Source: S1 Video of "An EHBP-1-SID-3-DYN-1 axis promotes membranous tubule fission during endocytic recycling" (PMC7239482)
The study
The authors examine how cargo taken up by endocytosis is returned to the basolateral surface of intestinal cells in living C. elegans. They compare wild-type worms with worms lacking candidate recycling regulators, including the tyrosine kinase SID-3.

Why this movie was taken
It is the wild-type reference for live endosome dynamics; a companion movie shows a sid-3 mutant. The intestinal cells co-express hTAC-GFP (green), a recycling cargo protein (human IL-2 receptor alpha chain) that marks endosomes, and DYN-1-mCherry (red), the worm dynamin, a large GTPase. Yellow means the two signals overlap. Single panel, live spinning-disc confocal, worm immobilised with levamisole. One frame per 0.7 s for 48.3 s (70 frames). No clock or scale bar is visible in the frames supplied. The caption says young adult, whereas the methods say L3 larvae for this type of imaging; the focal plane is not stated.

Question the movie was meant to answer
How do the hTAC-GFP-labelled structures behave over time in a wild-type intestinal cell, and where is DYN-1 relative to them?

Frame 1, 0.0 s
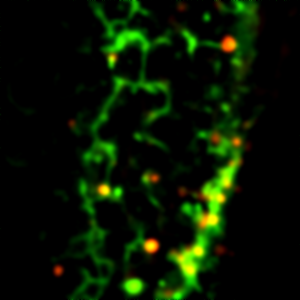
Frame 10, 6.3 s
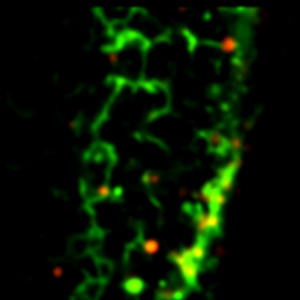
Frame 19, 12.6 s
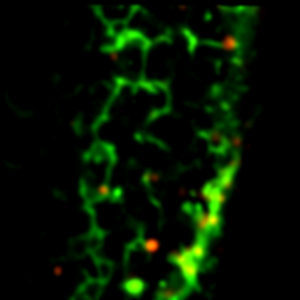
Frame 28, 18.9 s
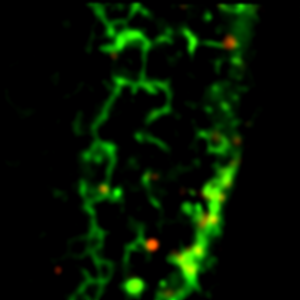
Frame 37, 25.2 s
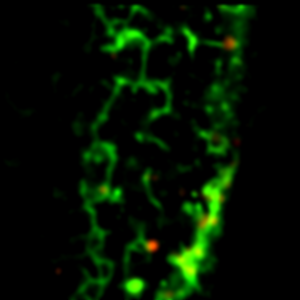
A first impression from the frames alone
A cargo element leaves a stationary DYN-1 site and reaches another endosome within about 2 s. Seen: at 0.0 s hTAC overlaps the DYN-1 punctum and has a short tail. At 0.7 s an elongated hTAC element hangs from the side of the punctum facing the next tubule. By 2.1 s the punctum has lost its hTAC and there is hTAC at the near end of that tubule. DYN-1 stays with the donor and does not travel. Known: dynamin can sever membrane necks. Inference: a tubular carrier is released at a DYN-1 site and delivered sideways to another endosome, not to the surface. This is the only event in the movie with the order expected for release. The stretched shape one frame before separation suggests pulling, but no neck is resolved.

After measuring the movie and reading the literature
Cargo piece leaves dynamin spot, reaches neighbour
In the first three seconds one bright piece of cargo membrane moves away from a stationary dynamin spot and comes to rest against the next endosome; this single event is real, but it is the one the authors show in their Figure 5C and already call budding, fission and fusion.

The observation holds for one event in one wild-type movie, and the authors have already published that event.

At the start a bright hTAC body overlaps and hangs below a DYN-1 spot beneath the thick upper tubule. It moves away at about 5-6 pixels per frame, is clear of the spot by 1.4 s, touches the next tubule by about 2 s and rests by about 3 s. The DYN-1 spot stays within a pixel, and red in the moving body is no more than bleed-through. Drift is 0.1 pixel or less and no frame is repeated. A tracker found three places with fast shifts in this movie; only this one starts at a DYN-1 spot.

Three steps of the interpretation are untested or went against it. Scission is not recorded: the movie opens with the body already leaving at near full speed, with little stretching and no visible neck, so a free carrier passing the spot could look similar. Dynamin's causal role cannot be tested from one wild-type event. Fusion was tested as far as the movie allows and not supported. The body stays a separate knob until 7.7 s, then fades over two frames. With the knob excluded, the nearby recipient shows no gain as it fades, although full local transfer should have stood out by 2-3 standard deviations; rapid spreading along the network would escape detection, because network noise is as large as the knob. The body had also lost over half its in-focus signal on the way, which fits movement out of the plane. A brightening of the recipient at frame 7 coincides with a small wobble and dimming elsewhere, so I do not count it.

The sid-3 movie gave no departure from a DYN-1 spot, but it is short, with about two such spots, and does not test frequency.

Fig 5C, wild-type row, boxes the same DYN-1 spot, with arrowheads on the same body in images that look like frames 1-4, labelled budding, fission, fusion and fusion. The text names carrier fusion with the opposite endosome and gives about 71% fission per budding event in wild type and 26% in the mutant. Fission of recycling tubules blocked by a dynamin inhibitor was reported earlier in mammalian cells.

What remains is a caution about one printed example: later frames show docking and disappearance, not fusion. Fast z-stacks or photoactivated cargo would decide.

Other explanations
(a) An already free vesicle or tubule passing over, under or pausing at the DYN-1 spot. For: near full speed from the first interval (5.6 then 6.3 px), no earlier frame. Against: close overlap in frame 1. About 30%.
(b) For the end of the event: docks, then leaves the focal plane or moves off without fusing. For: halves in brightness in transit, distinct to frame 12, no gain nearby when it vanishes. Against: knob joined to the tubule in the image; network noise as large as the knob. About 60%.
(c) Tip of a continuous tubule bending through the focal plane. For: dimming. Against: clean dark gap behind it. About 10%.
(d) Drift, misregistration or spliced or repeated frames. Against: shift 0.1 px or less, neighbours and DYN-1 stay put, no repeated frame. Below 2%.

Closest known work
PMC7239482 (source, opened): same event, same images, same reading. Left over: only the later frames, which do not demonstrate the fusion step.
PMC3091875 (opened, passages): in cultured mammalian cells the dynamin inhibitor dynasore blocks fission of recycling tubules; same general idea, not worm intestine, and no delivery to a neighbouring endosome in the passages read.
PMC8219167 (opened, passages): hTAC recycling tubules in worm intestine need SNX-3; same cargo and tissue, no single carrier events in the passages read.
PMC8504969 (search abstract only, not opened): yeast dynamin Vps1 releases endosomal recycling carriers.
PMC6281616 (search abstract only, not opened): EHD1, dynamin family, carrier formation, worm complementation.

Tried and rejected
A second DYN-1 punctum at (104, 189) loses GFP abruptly between frames 6 and 7 (206 to 141) but no travelling element is seen and the movie wobbles at that frame: not counted. It does weaken the claim that this is the only DYN-1-linked change.
A GFP spot near (190, 192) jumps back and forth in frames 21-29 without transfer.
Recipient gain: the recipient arm brightens (110 to 135) at frame 7, 2 s or more after contact and with the wobble, while another tubule dims (48 to 36): not accepted as transfer, though it cannot be wholly excluded.
My earlier recipient-network total included the knob itself, so it could not test transfer; redone with the knob excluded.
DYN-1 in the carrier: rejected, red is below bleed-through.
S2 tracker hits: inspection of two found tubule changes, not departures from a DYN-1 spot.

